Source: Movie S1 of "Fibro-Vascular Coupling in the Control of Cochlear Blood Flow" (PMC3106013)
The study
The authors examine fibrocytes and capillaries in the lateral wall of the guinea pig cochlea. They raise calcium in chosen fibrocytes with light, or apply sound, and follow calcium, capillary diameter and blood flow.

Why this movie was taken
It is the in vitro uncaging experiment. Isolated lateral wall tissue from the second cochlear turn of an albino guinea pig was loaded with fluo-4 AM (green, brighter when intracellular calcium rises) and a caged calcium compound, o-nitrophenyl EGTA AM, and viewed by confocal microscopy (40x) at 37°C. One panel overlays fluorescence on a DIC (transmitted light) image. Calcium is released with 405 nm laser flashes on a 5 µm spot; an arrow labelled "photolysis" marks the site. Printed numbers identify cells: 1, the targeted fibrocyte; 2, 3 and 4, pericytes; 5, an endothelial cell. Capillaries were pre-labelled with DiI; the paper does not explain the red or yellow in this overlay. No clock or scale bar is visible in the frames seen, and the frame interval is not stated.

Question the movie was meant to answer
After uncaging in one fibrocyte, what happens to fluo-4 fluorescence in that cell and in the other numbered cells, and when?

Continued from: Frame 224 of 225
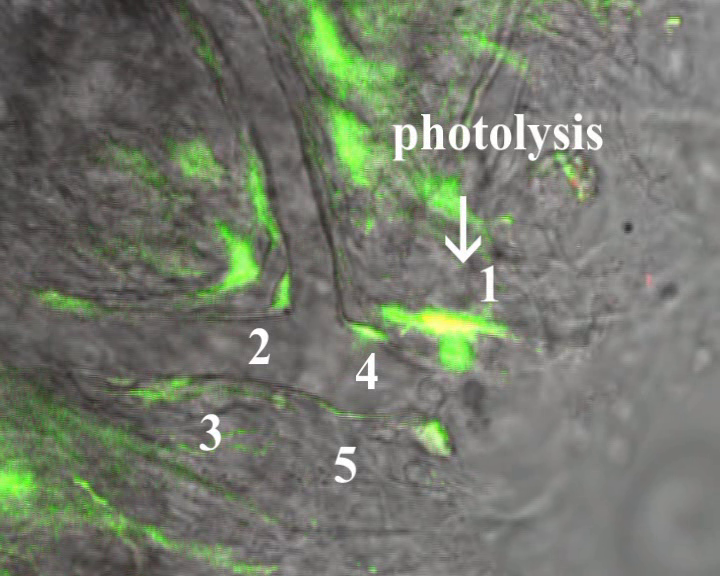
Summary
Fibrocytes beside capillaries in the cochlear lateral wall can probably pass a calcium signal to vascular cells. The tissue is quiet through frame 45. At frame 46, uncaging has raised calcium in fibrocyte 1 and the rounder body touching it. Pericyte 2 edges up from about 82, climbs steeply at 100 and peaks by 109. Pericyte 3 steps up at 118, then pericyte 4 and endothelial cell 5 step up together at 145, after small early rises. An unnumbered patch on pericyte 3's wall brightens at 172. Pericyte 4's body peaks at 154–171; cell 5 fades from 154.

Recovery is only partial: all four numbered vascular cells are still brighter at 224 than at frame 1. Fibrocyte 1 also declines partly, in its vessel-facing end and rounder body, while its core stays bright. A diffusible messenger such as ATP, or gap-junction relay, could carry the signal. The capillary walls do not measurably move, so calcium rises here without an evident mechanical response.

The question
Fibrocyte 1 brightens first (frame 46) and stays well above its starting level. Each scan is held for nine frames, so the steep rises come six scans later in pericyte 2 (100), eight in pericyte 3 (118), and eleven in pericyte 4 and endothelial cell 5 (145). All four then dim to different degrees; pericytes 2 and 3 show only small later bumps. The movie answers the question partly: the sequence is clear, but there are no times in seconds, and the main rises in cells 4 and 5 cannot be ordered. Near-saturation hides the size and course of fibrocyte 1's rise. One trial without a flash-only control (no caged calcium) cannot prove causation or identify the messenger.

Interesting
1. Pericyte 4 lies closest to fibrocyte 1 but gives its main response after pericytes 2 and 3, though it creeps up slightly from 118. Receptor or coupling differences, or relay along the vessel wall, could explain this. I am fairly sure of the order, unsure of the cause. Repeated trials with purinergic or gap-junction blockers would test it.

2. Fibrocyte 1's core stays bright while the vascular signals fade partly. Messenger release may be brief, or receptors may desensitise; laser injury could sustain the source. I am moderately sure of the mismatch. A ratiometric or lower-affinity dye, a membrane-integrity dye and a second flash would help.

3. An unnumbered rounded, granular cell between the photolysis site and the tissue edge is steady before the flash, then dims gradually, losing about 40% of its fluo-4 signal by 154 and half by 224, while most neighbours do not. This could be dye loss from a damaged cell, falling calcium, or movement out of focus. The dimming is clear, its meaning uncertain. Z-stacks, a viability dye and a macrophage marker could identify the cell and process.

